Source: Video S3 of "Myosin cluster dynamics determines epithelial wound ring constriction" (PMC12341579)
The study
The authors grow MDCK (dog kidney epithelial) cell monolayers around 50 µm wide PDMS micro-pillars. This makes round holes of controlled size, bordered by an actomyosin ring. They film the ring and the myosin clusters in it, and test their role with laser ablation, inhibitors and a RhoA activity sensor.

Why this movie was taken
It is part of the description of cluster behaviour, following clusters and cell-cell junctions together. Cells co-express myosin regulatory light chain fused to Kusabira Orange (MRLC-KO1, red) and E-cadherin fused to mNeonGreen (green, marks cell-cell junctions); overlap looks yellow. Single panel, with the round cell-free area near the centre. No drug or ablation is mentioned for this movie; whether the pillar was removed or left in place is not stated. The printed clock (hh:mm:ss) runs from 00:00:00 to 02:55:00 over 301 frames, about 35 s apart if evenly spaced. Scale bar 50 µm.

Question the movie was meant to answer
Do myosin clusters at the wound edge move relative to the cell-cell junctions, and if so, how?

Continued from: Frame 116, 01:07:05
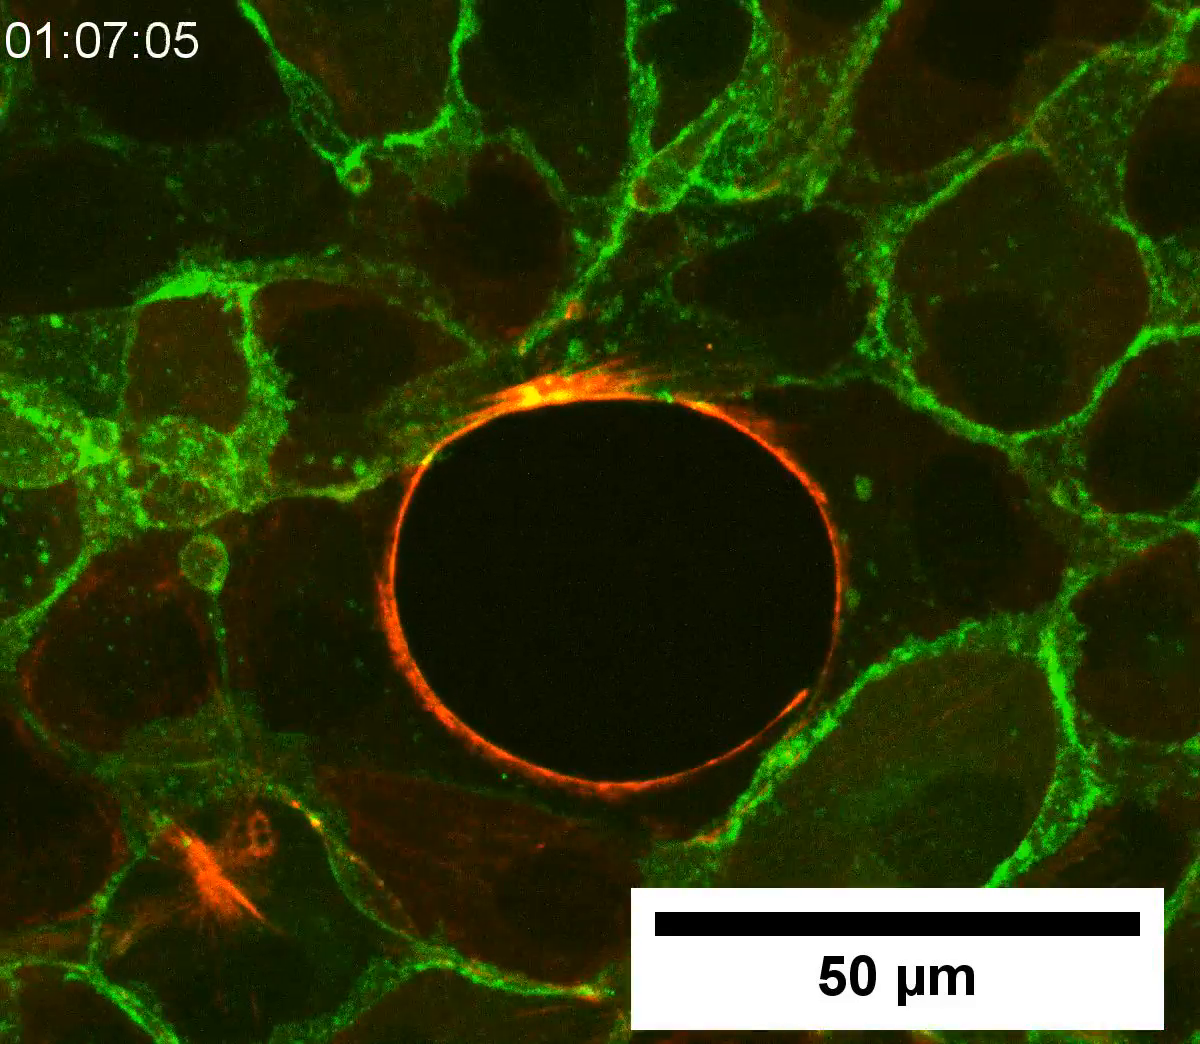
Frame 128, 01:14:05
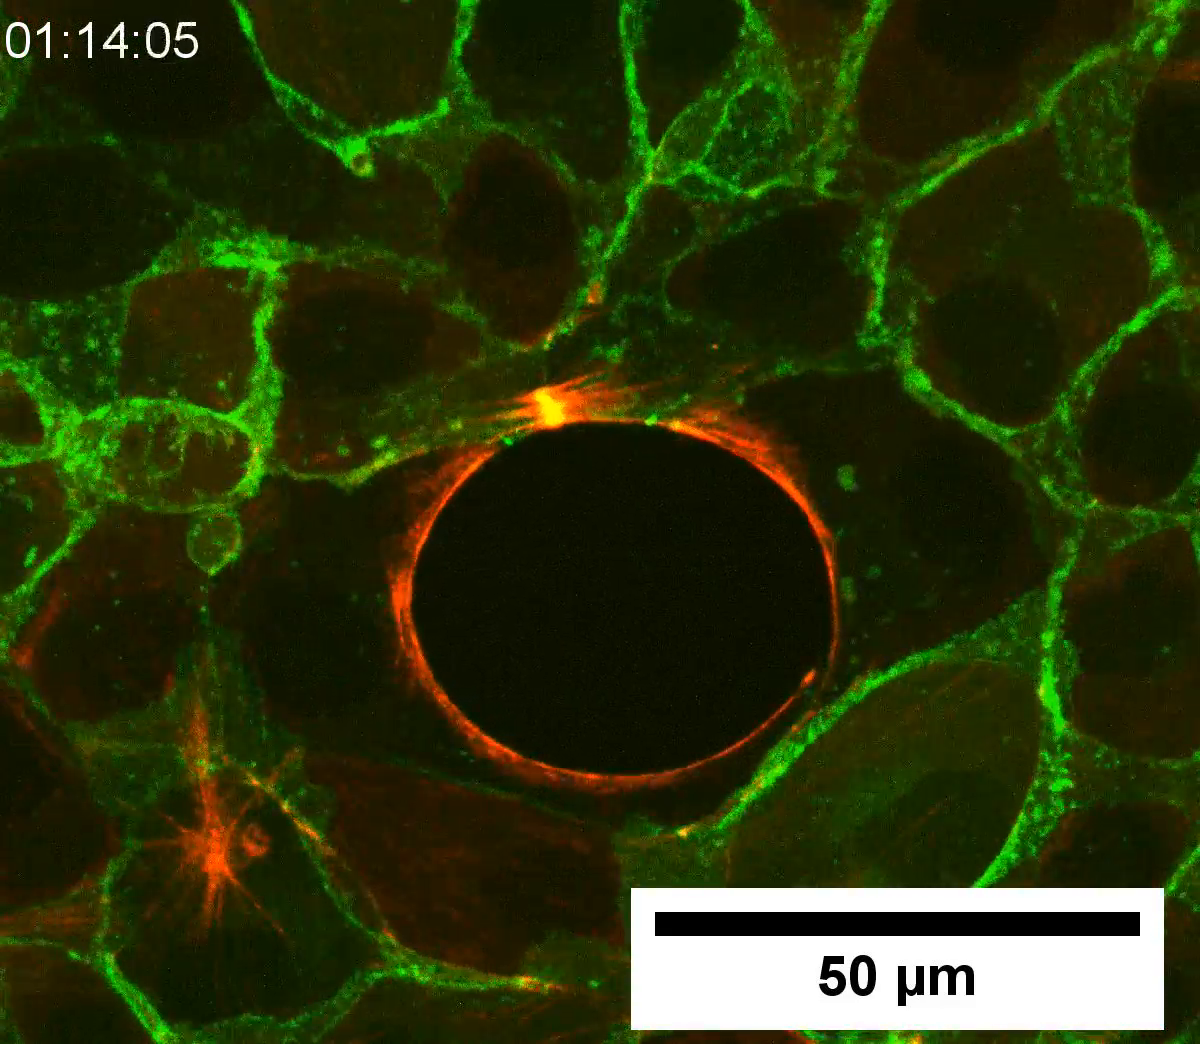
The ring is now closing as its top margin contracts strongly. The hole narrows by about 2 µm and loses about 3 µm in height, with the top, left and bottom margins advancing gradually. Some focal drift is possible, because E-cadherin sheets to the left also resolve into sharper rims, but it would not by itself explain junctions converging along the edge.

The left-hand junction travels about 8 µm toward the upper-left myosin cluster, while the right-hand junction moves about 3 µm, largely inward with the margin. The margin between them shortens from roughly 26 to 15 µm, and myosin condenses into a compact cluster, overlapping E-cadherin, with fibres converging on it. A thin E-cadherin strand meets the cluster from behind, so at least two cells probably share this margin, with the cluster at their contact. The cluster shifts only about 2.5 µm, partly inward, so the left-hand junction is catching up without having crossed it.

Myosin also splays behind the margin in the left and upper-right cells, perhaps as actin bundles join the ring. The two lobes show no clear furrow, weakening cytokinesis. The lower-left bundle reopens into an aster.

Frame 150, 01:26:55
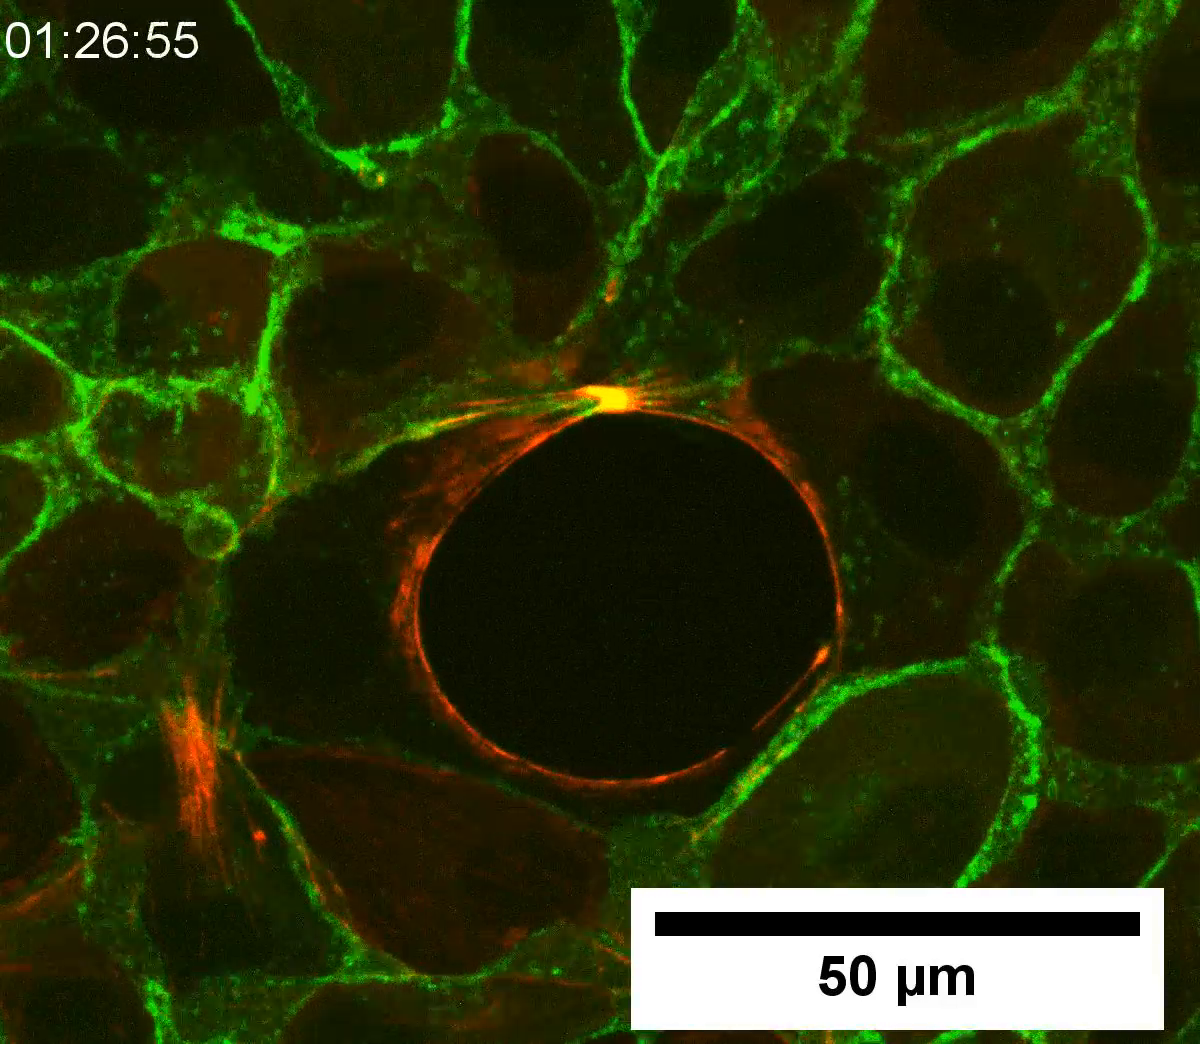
The cells between the left- and right-hand junctions are being squeezed out of the margin, as E-cadherin foci from both junctions arrive at one myosin II cluster. The left-hand focus travels about 8 µm clockwise and ends just behind the cluster. The right-hand junction's leading focus slides about 6 µm the other way and meets the cluster at about 01:20. The cluster itself moves about 6 µm clockwise, mostly after the first four minutes. The margin between the two foci therefore shrinks from roughly 15 µm to a few micrometres, which supports cortical shortening drawing cluster and junctions together rather than past one another. Other E-cadherin specks of the right-hand contact lag behind along a stretch with thinner myosin. Fibres splay behind the left-hand cell's margin toward the cluster, probably transmitting tension to it.

The hole keeps closing until about 01:19, then regains about 2.5 µm in height at nearly unchanged width, so local contraction gives way to reopening. At the lower right, myosin separates late into an offset strand and the bottom segment, about 3-4 µm apart, without obvious recoil; slipping or local thinning are possible.

Behind the ring, the far-right contacts return toward the hole, probably easing the stretch, while the lower-left aster reorganises into a parallel bundle.

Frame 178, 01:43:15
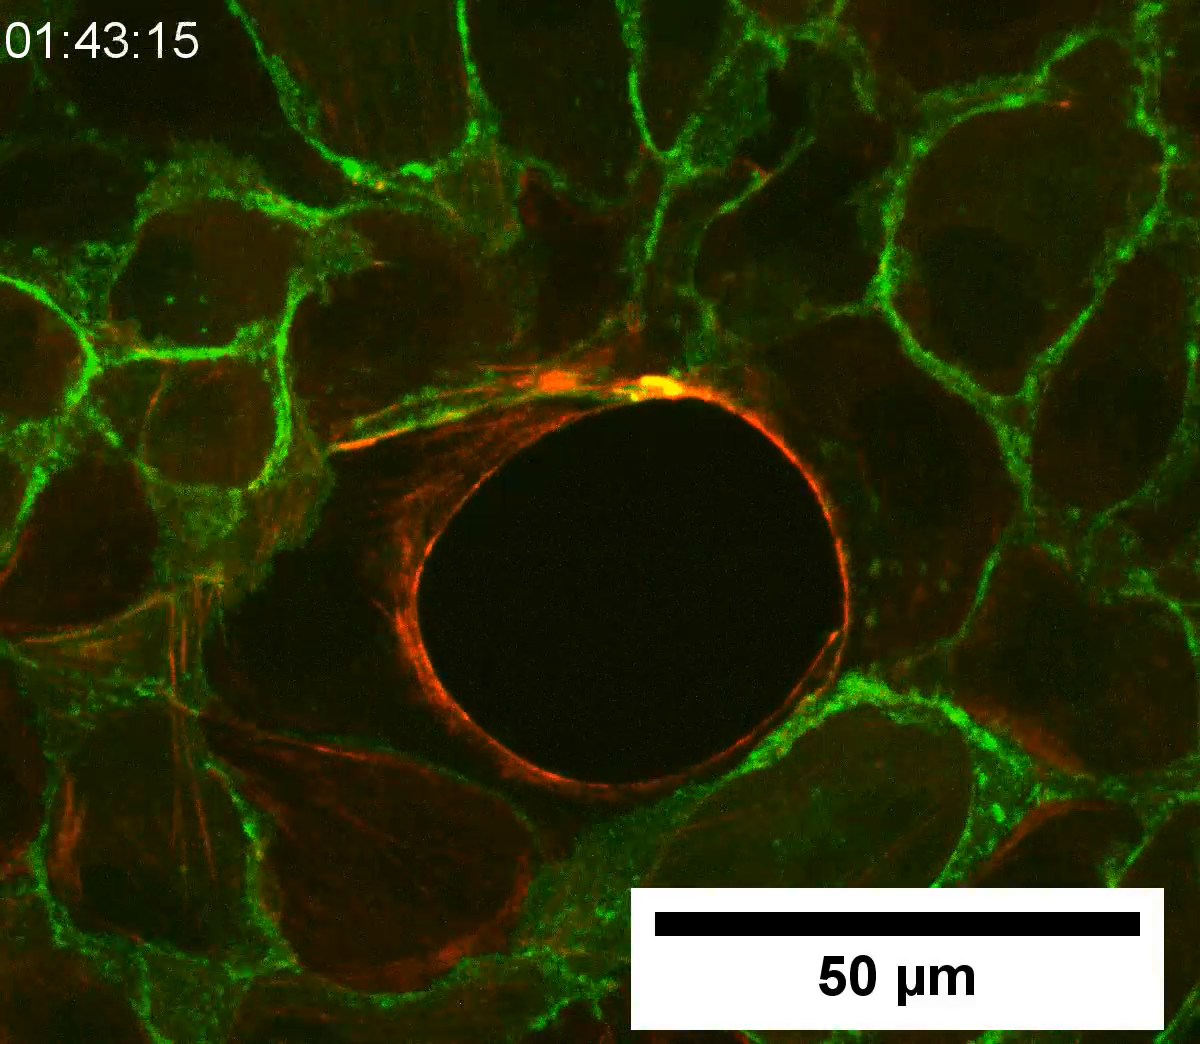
The ring has stopped closing, and its main myosin II cluster now travels with an E-cadherin contact. After moving only about 1.5 µm in eight minutes, the cluster slides clockwise, totalling roughly 5-6 µm, and the two signals stay overlapped. The right-hand cell's segment shortens as its myosin brightens near the cluster, while the left cell's segment lengthens. The right-hand cell is probably reeling in the joined complex, so here I see shared transport rather than crossing. A small E-cadherin focus with little myosin, left several micrometres behind on the margin, also catches up with the cluster and halves its distance.

Some myosin does not follow: a second, E-cadherin-poor accumulation grows about 10 µm behind, where fibres meet just behind the margin, near a contact between the cells above.

At the lower right, the offset strand and bottom segment become continuous early, so earlier slip or local thinning was repaired without recoil. The hole grows about 2 µm in height and less in width, through relaxation or basal focal drift.

Left of the ring, the myosin bundle spreads into long, thin fibres as E-cadherin-bearing membrane extends toward the hole. This suggests relaxing contraction and basal spreading, though focal drift could contribute.

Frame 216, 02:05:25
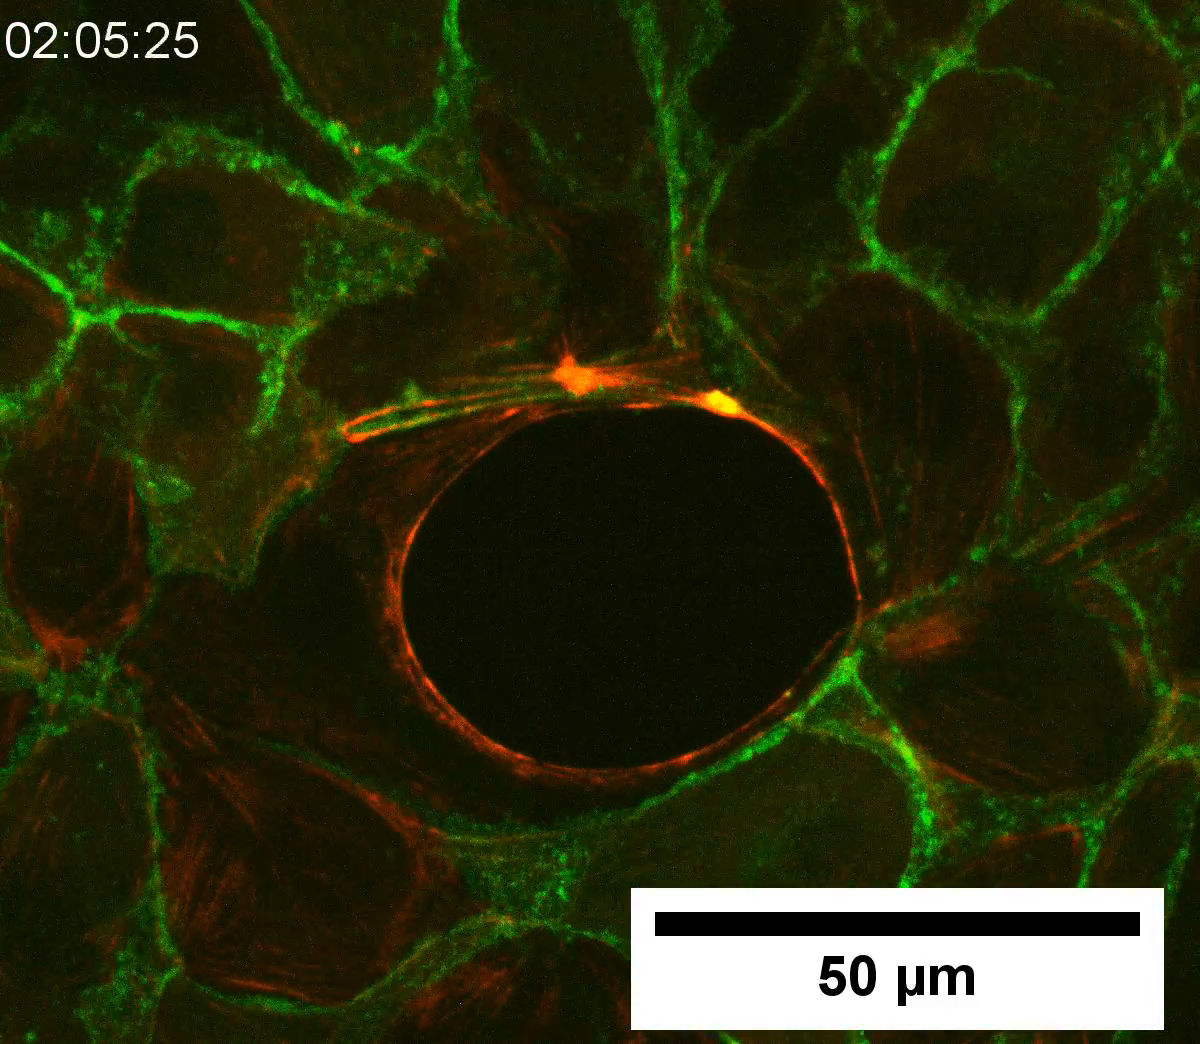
The right-hand ring cell keeps reeling in the joined myosin II-E-cadherin cluster, which slides about 6-7 µm clockwise by 01:57:50, then stalls. The two signals stay overlapped, and the contact above follows by about 4 µm, which supports shared transport. The E-cadherin-poor accumulation shifts only about 2 µm, so their separation grows from roughly 11 to 15 µm. It condenses into a star with fibres on both sides, probably a tension-bearing node of cortex left behind.

The ring changes shape without clearly closing: it widens by about 3 µm and loses about 2 µm in height, a mix that focal drift alone would not explain. At the right, an E-cadherin contact now reaches a pointed corner of the margin, and myosin gathers beside it late, suggesting the neighbours pull there. The intervening segment straightens as it shortens, probably under tension.

On the left, myosin splayed behind the margin thins. The neighbour's basal sheet loses its link to cells below and withdraws its lower tip, while the left ring cell probably spreads into the gap.

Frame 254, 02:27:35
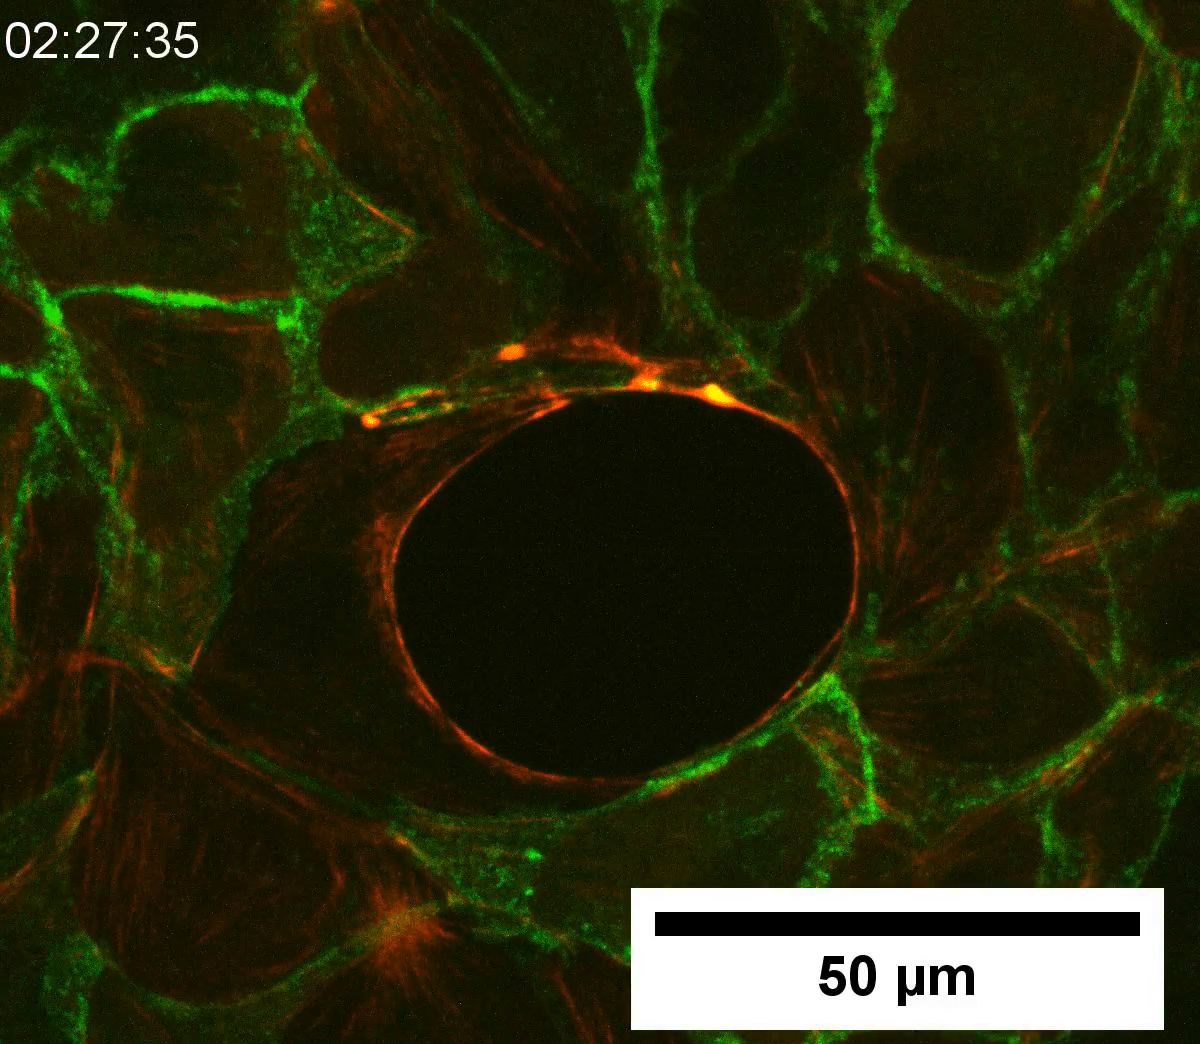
The E-cadherin-poor myosin II node is travelling along the ring toward the joined myosin-E-cadherin cluster. It slides about 7 µm clockwise, mostly within the first eight minutes, and the gap halves from 15 to 7-8 µm. The cluster itself moves about 2 µm clockwise and then about 3 µm back toward the node, so it ends nearly where it began and the approach becomes mutual. This is clear movement of myosin relative to a junction, without crossing it, although the node picks up more E-cadherin as it travels. My view of a node left behind was premature; shortening cortex between the two probably draws them together. Later, a second compact accumulation appears further back along the contacts, joined to the node by a myosin-rich arc.

The ring is not closing: the hole gains about 3 µm in height at nearly constant width. The right-hand corner rounds off as myosin beside it disperses into fibres, suggesting the neighbours' pull eased.

Behind the ring, the left neighbour's basal sheet re-extends about 10 µm downward, reversing its withdrawal. At the lower left, myosin gathers into an aster at a contact that shifts toward the hole, suggesting local contraction.

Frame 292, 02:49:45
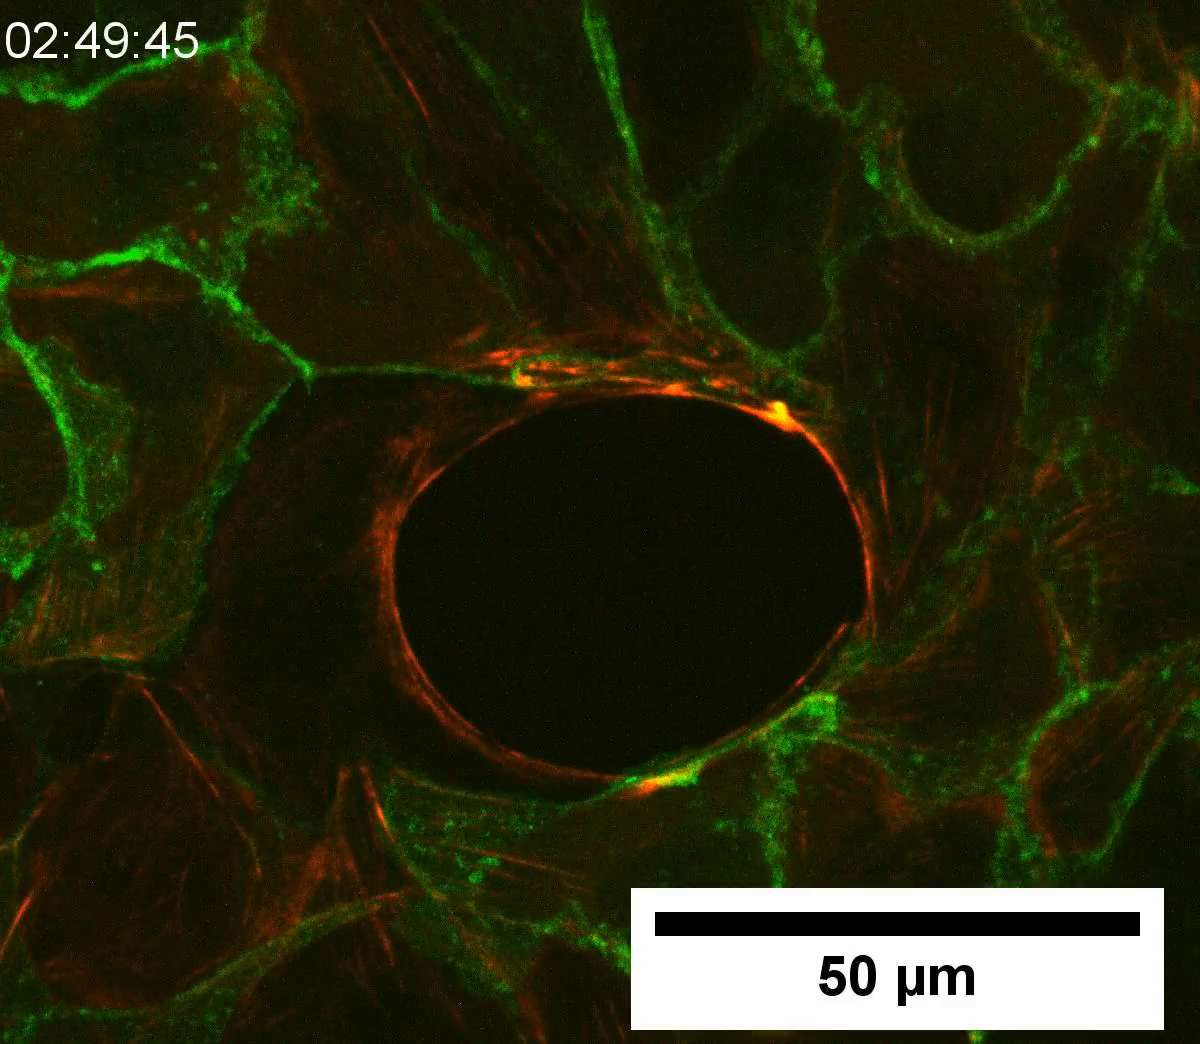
The squeezed top cell is retracting from its left end, and its neighbours seal together behind it. Its tip travels about 15 µm clockwise, speeding up after 02:38, as a single E-cadherin contact lengthens behind it from roughly 4 to 20 µm. Two contacts are apparently being zipped into one new junction between the left ring cell and the cell above it. Myosin moves with the tip at first, then weakens as E-cadherin remains. The second myosin accumulation instead stays within about 2 µm of its place until the tip draws level with it; it lies just outside the tip's E-cadherin outline, probably in the cell above.

On the ring, the left cell's myosin cable ends in a small pointed bump that slides about 12 µm clockwise along the margin, so this cell probably takes over edge that the top cell gives up. The joined myosin-E-cadherin cluster resumes clockwise travel, about 6-7 µm, mostly in the second half, with both signals still overlapped. The node closes to about 5 µm, follows it, then can no longer be separated from the surrounding strands; merging or dispersal are both possible, and no crossing is visible.

The hole widens by about 1 µm without closing. At the lower right the segments separate again into a step, while below, myosin gathers from about 02:34 on a condensing E-cadherin contact.

